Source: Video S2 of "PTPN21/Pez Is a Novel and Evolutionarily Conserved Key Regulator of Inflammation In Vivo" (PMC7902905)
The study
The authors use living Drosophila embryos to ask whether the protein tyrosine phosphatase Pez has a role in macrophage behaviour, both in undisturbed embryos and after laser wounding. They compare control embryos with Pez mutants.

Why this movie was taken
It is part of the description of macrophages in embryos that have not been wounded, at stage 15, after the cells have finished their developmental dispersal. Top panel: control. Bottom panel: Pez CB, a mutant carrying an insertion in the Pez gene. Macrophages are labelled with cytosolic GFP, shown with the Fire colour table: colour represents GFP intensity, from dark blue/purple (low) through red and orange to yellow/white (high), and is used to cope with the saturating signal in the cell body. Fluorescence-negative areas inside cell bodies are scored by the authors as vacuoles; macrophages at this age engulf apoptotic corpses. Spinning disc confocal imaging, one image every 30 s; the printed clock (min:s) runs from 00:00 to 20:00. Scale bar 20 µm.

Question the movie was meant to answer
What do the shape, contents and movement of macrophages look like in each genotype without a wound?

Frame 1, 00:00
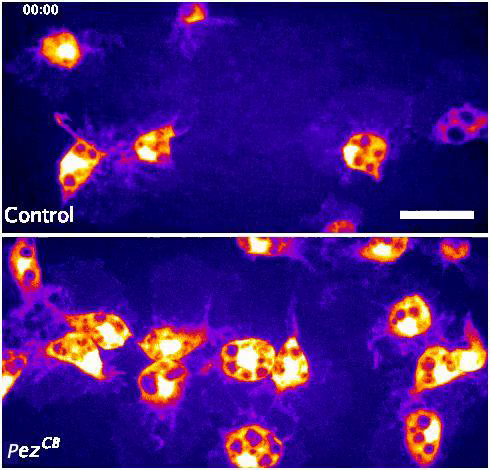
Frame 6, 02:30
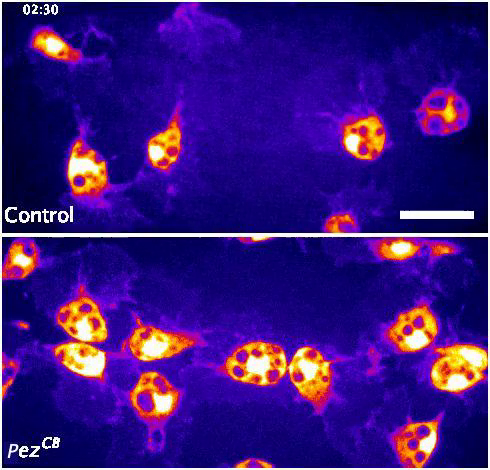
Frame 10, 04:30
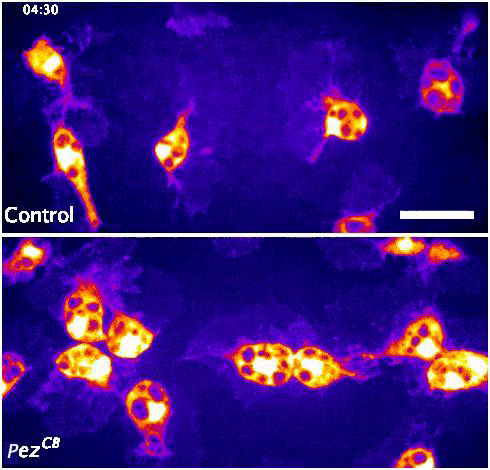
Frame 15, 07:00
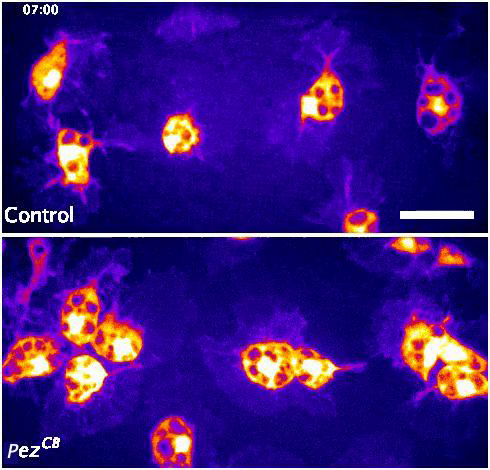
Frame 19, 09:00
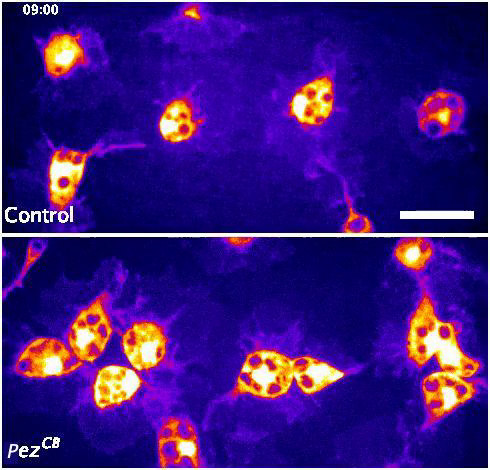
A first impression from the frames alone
Ring on a protrusion becomes a ring cluster at the body as the cell crawls toward it. Frames show one GFP-rimmed ring at the end of a thin process, several smaller rings beside it by about 04:30, then a shortened process with the rings against the body while the cell crawls the same way and then toward the field edge. Filopodial phagocytosis is already described in wild-type embryos (PMC7262594). Inference: a process catches and reels in debris, and one captured object may be divided or joined by others while still away from the body. The possibly new part is the increase in ring number before arrival. Looped or folded membrane remains possible.

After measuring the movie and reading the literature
Macrophage moves onto bubbles in its own protrusion
In one mutant fly embryo, one immune cell holds a dark, bright-edged bubble in a protrusion, more small bubbles appear next to it, and the cell body moves up to them until they touch it, which resembles ordinary debris uptake although nothing in the movie labels what the bubbles contain.

What the rings are cannot be tested here: nothing labels corpses or membrane, and only two-dimensional display images are available. What follows is morphology from one cell.

The sequence is real. A Pez CB macrophage holds a dark, GFP-rimmed hole in a pale protrusion, and by 05:30 three to five holes lie against its body. At 03:00 every setting counts one hole. Before that the region is less clean: faint gaps are visible in frames 2-5, and the most sensitive setting counts four at 01:00. The number visible on the protrusion therefore rises, but hidden holes at the start are not ruled out.

The approach has two phases. From 01:00 to 02:30 the ring moves about 1.9 um toward the body, with the body edge advancing only 0.8 um. From 02:30 to 05:30 the ring shifts 1.9 um outward while the body edge and the bright cell centre advance about 6 um. So a small retraction comes first, but most of the closure is the body moving onto the rings.

The first ring persists while smaller holes appear beyond and beside it. Its area falls from 6.1 to 3.6 um2 as the first satellite appears, which would suit division, then returns to about 5 um2, which would not. No split is seen.

Related events occur elsewhere. A second Pez CB cell in this movie goes from loops in a protrusion to vacuoles in the body. In Video S1 a Pez2 cell clearly draws a ring on a stalk into a nearly stationary body, so reeling-in does happen in these cells; control cells there show noisy rings at protrusion ends. A Draper-eGFP cell absorbs edge holes into its outline. None of these establishes an increase in number, and the stage 15 control panel has no clear case. No comparison between genotypes is possible.

I put ordinary uptake of several neighbouring pieces at the cell front at about 50%. The same group described lamellipodial engulfment, filopodial retrieval and many small uptake events before a final one. Their statement that stage 15 embryos have little free debris speaks against debris capture and keeps folds, fluid-filled vesicles and hidden vacuoles as serious rivals.

The paper counts body vacuoles and tracks unwounded cells, finding no difference, and does not describe this sequence in what I read. What remains new is a single unlabelled example. Membrane and corpse markers in unprojected stacks every few seconds would decide it.

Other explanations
1. Folds or lamella gaps, some closing as fluid-filled vesicles. For: early lattice, changing shapes, likely z-projection, little debris at stage 15. Against: one hole persists at least 4 min and holes travel with the body. About 22%.
2. Vacuoles present from the start in another plane, or too dim to see until cytoplasm brightens the protrusion. For: distal mean rises from 35 to 46-57; early gaps. Against: new holes accompany broadening of the tip. About 15%.
3. One captured object divides in the protrusion. For: first ring area falls 6.1 to 3.6 um2 over frames 6-8; summed hole area at frame 12 (about 4.6 um2 from a check diameters) is near the first ring alone at frame 6 (about 4.2). Against: area recovers to 5.0-5.1, the ring persists, no neck seen at 30 s. About 8%.
4. Reeling-in by the process. For: 1.9 um of early movement toward the body here, and a clear case in the Pez2 cell of Video S1, where a ring on a stalk moves about 60 px toward a nearly stationary body. Against as the main motion here: the larger part of closure is body advance. About 5% as the main account; a partial contribution is likely.
5. A Pez-specific behaviour cannot be tested on so few cells. Rings on protrusions also occur in a control embryo (37), and body vacuole counts do not differ (38).

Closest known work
PMC7262594 (opened), nearest: same group and cells. Wild-type macrophages migrate toward debris and wrap it with lamellipods, or draw small pieces in with filopods (2.5% of events at stage 15); many small events can precede a final envelopment. Same: capture ahead of the body, several uptake events, body advance or retraction. Left as new: only the view of several unlabelled holes accumulating on one protrusion before reaching the body, in 1 cell.
PMC7612538 (opened by keyword): successive uptake, continued motility, several macrophages sharing a fragmenting corpse; no ring clusters on protrusions.
PMC10023159 (search result only): engulfed C. elegans exophers break into smaller vesicles; other organism and cell type.
PMC5962816 (search result only): macropinosome imaging in fly embryos, for rival 1.

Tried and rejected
A first hole detector found nothing, even rings plain to the eye, and was discarded; a cropped version finds known body vacuoles (13, 21). My earlier statement that the ring is never reeled in was too strong and is withdrawn (40). My earlier statement that every threshold gives one hole at frames 6-7 was wrong for frame 6 at one setting (21). Duplicate frames excluded (2). The drift test is weak. Searches for macropinocytosis, piecemeal uptake and phagosome division gave no matching report (19, 27, 28, 33, 34).

